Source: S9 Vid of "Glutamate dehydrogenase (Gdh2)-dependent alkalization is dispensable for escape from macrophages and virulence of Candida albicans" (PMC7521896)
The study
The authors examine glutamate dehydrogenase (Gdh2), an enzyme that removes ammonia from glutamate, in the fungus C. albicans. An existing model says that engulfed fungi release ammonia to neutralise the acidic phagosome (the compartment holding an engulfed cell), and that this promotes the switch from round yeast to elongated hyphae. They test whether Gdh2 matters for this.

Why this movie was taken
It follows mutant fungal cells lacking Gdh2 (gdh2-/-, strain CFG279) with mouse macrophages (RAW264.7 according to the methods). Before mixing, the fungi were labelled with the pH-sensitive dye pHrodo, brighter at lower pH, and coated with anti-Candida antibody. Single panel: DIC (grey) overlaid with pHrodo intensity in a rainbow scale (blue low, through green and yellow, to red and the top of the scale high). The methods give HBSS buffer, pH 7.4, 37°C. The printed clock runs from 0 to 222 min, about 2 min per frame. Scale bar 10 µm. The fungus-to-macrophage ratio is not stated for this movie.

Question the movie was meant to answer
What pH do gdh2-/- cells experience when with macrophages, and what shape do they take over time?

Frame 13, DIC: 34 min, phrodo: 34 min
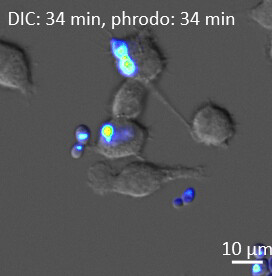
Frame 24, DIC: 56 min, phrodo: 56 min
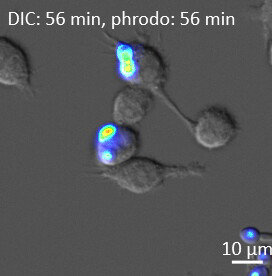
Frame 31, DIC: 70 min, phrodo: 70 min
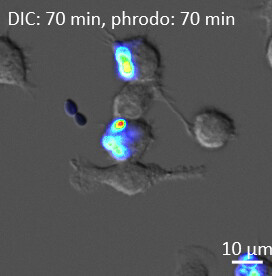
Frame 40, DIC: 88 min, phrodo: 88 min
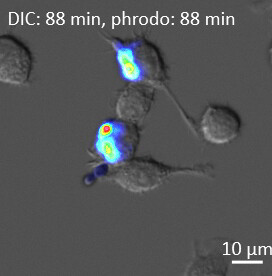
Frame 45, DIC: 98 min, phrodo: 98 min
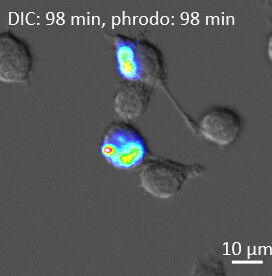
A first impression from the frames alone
Cell shape separates by acidity: strongly acidic cells stay compact, while filaments come from cells never shown in strong acid. Frames: the pHrodo-bright cells in the two macrophages form no clear hypha up to 222 min. In the same dish and over the same time, a rod tens of micrometres long is present at 154-160 min and another is growing in at 212-222 min. The notes put the first hypha's parents at low to intermediate pHrodo, with a germ tube begun before uptake; the second hypha's parent is unresolved. Established: other work reports that hyphae can start in acidic phagosomes. Inference: Gdh2 is dispensable for filamentation, but acid, confinement or early uptake may still hold back these cells, by a Gdh2-independent route. The number of cells is very small, and glare could hide short germ tubes.

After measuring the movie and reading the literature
Engulfed acidic Candida rarely, not never, make hyphae
In this recording the most acid-bright engulfed fungal cells mostly stay compact while long hyphae come from dimmer cells, one pair of which had germinated before being engulfed, but the rule is not strict because one quantified engulfed cell and probably two others made hyphae while acidic.

Tests that would settle the claim come first: none of the movies I opened blocks acid, and uptake-matched growth rates and blinded scoring were not done. Cause is therefore untested.

What is seen supports a tendency. S9 turns out to be a crop of S7: four of four frames match at the same frame number and position. The wider view shows where the first entering hypha came from. Two cells lay outside, put out germ tubes at about 56-78 min, and were covered by a macrophage at about 84-90 min. Inside, they stayed at low to intermediate pHrodo, 0.34-0.42 on the displayed scale, against 0.52-0.75 for the two bright macrophages. So the reader's note about this hypha is right. The second hypha comes from a macrophage holding a dim cell, with uptake order unresolved. In S7 at the same time I could tie a filament to the bright cell in only 2 of 30 bright spots, a lower bound because glare hides short tubes. The bright pair in the upper macrophage shows no clear hypha for 222 min.

The strict rule fails. In S12 one cell of one was engulfed as a yeast, turned bright, and made a filament about 140 min later while still bright; the authors plot its raw signal, in their pH 4-5 range. Two more cases are probable: an S7 pair whose tail grows while it turns yellow to red, and a blunt rod about 2 µm wide leaving the brightest macrophage of S9 from about 140 min, which I take for a hypha at 80%. A nearly signal-free pair that stays compact at 70-88 min breaks the rule from the other side.

The simplest reading is order of events plus a partial brake. Cells that germinate first carry long, unlabelled, dim filaments into the macrophage; cells taken up as yeast acidify and filament late or not at all in this time. Acid, confinement and nutrients are not separated.

This is not new. Westman and colleagues, which I opened, report that hyphae start in acidic phagosomes and extend faster when acidification is blocked. Against a general brake, wild-type hyphae grew as well inside as outside in another study. The source paper claims acid initiation from this very movie and notes that hyphae inside are relatively short in HBSS. Its ionophore control shows the brightness is acid in both strains but does not score shape. What is left is one recording of a mutant showing a known tendency.

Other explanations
1. Acid slows hyphae independently of Gdh2. For: 28 of 30 bright S7 spots lack an attributable filament; upper pair compact; PMC6134096 finds faster extension when acidification is blocked. Against: no acid block or timing-matched comparison here. 50%; compatible with the best explanation.
2. Detection bias: glare hides short tubes, and filament wall is unlabelled. For: several bright spots are elongated or smeared; S12 shows a filament where glare is low. Against: glare would not hide filaments tens of micrometres long. Contributes, 60%.
3. Long filaments leak or are not fully enclosed, so low pHrodo is a result of growth. For: the first hypha's mothers stay at 0.34-0.42 after covering. Against: full enclosure not shown either way. 35%.
4. The compact pair is injured or slow. Cannot tell; 20%.
5. The central rod is a retraction fibre or tether. For: ragged membrane at that site, frames 58-64. Against: constant width, blunt tip, stiffness, pHrodo at its base for over 60 min. 20%; S12 stands regardless.
6. Strict rule, acid cells do not filament: under 5%.

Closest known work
Nearest: PMC6134096 (Westman 2018, opened). Hyphae start in acidic phagosomes, and extend faster when the V-ATPase is blocked; its Fig S2E (legend read, image not seen) also includes extracellular growth. Same: acid permits but slows hyphae. Differs: wild type, ratiometric pH, RPMI-FBS. What is left as new: only that the tendency is visible in a gdh2-/- mutant in HBSS, in one recording.
PMC3953444 (opened): stp2Δ cells in acidic phagosomes fail to make hyphae, bafilomycin restores them. Same: acid goes with compact shape. Differs: other mutant, LysoTracker.
PMC4324242 (opened): strong LysoTracker around mnt1/2Δ hyphae goes with reduced extension, but wild-type hyphae grow as well inside as outside in RAW/J774, which speaks against a general brake.
PMC10581180 and PMC11482207 (folding and swelling of hyphae in phagosomes): abstract openings only, not opened.

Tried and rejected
My earlier view that the entering hyphae cannot be traced: wrong, the wide S7 view traces the first. Bottom-right germ tubes as its parents: rejected. Counting S7 as an independent repeat: rejected, same recording. Comparing colour rank across movies: rejected, scaling differs (S12 sits at 0.42-0.46 when the authors' raw values are high). The 0.90 in S12 at frame 110: treated as a colour-ranking outlier. The 'top' window in a check before frame 44 includes a neighbouring pair, so not used. S7 cell at x 510, y 375: timing blurred by focus, not used. Not run: acid block, timing-matched rates, blinded scoring (not possible or not done with these movies).

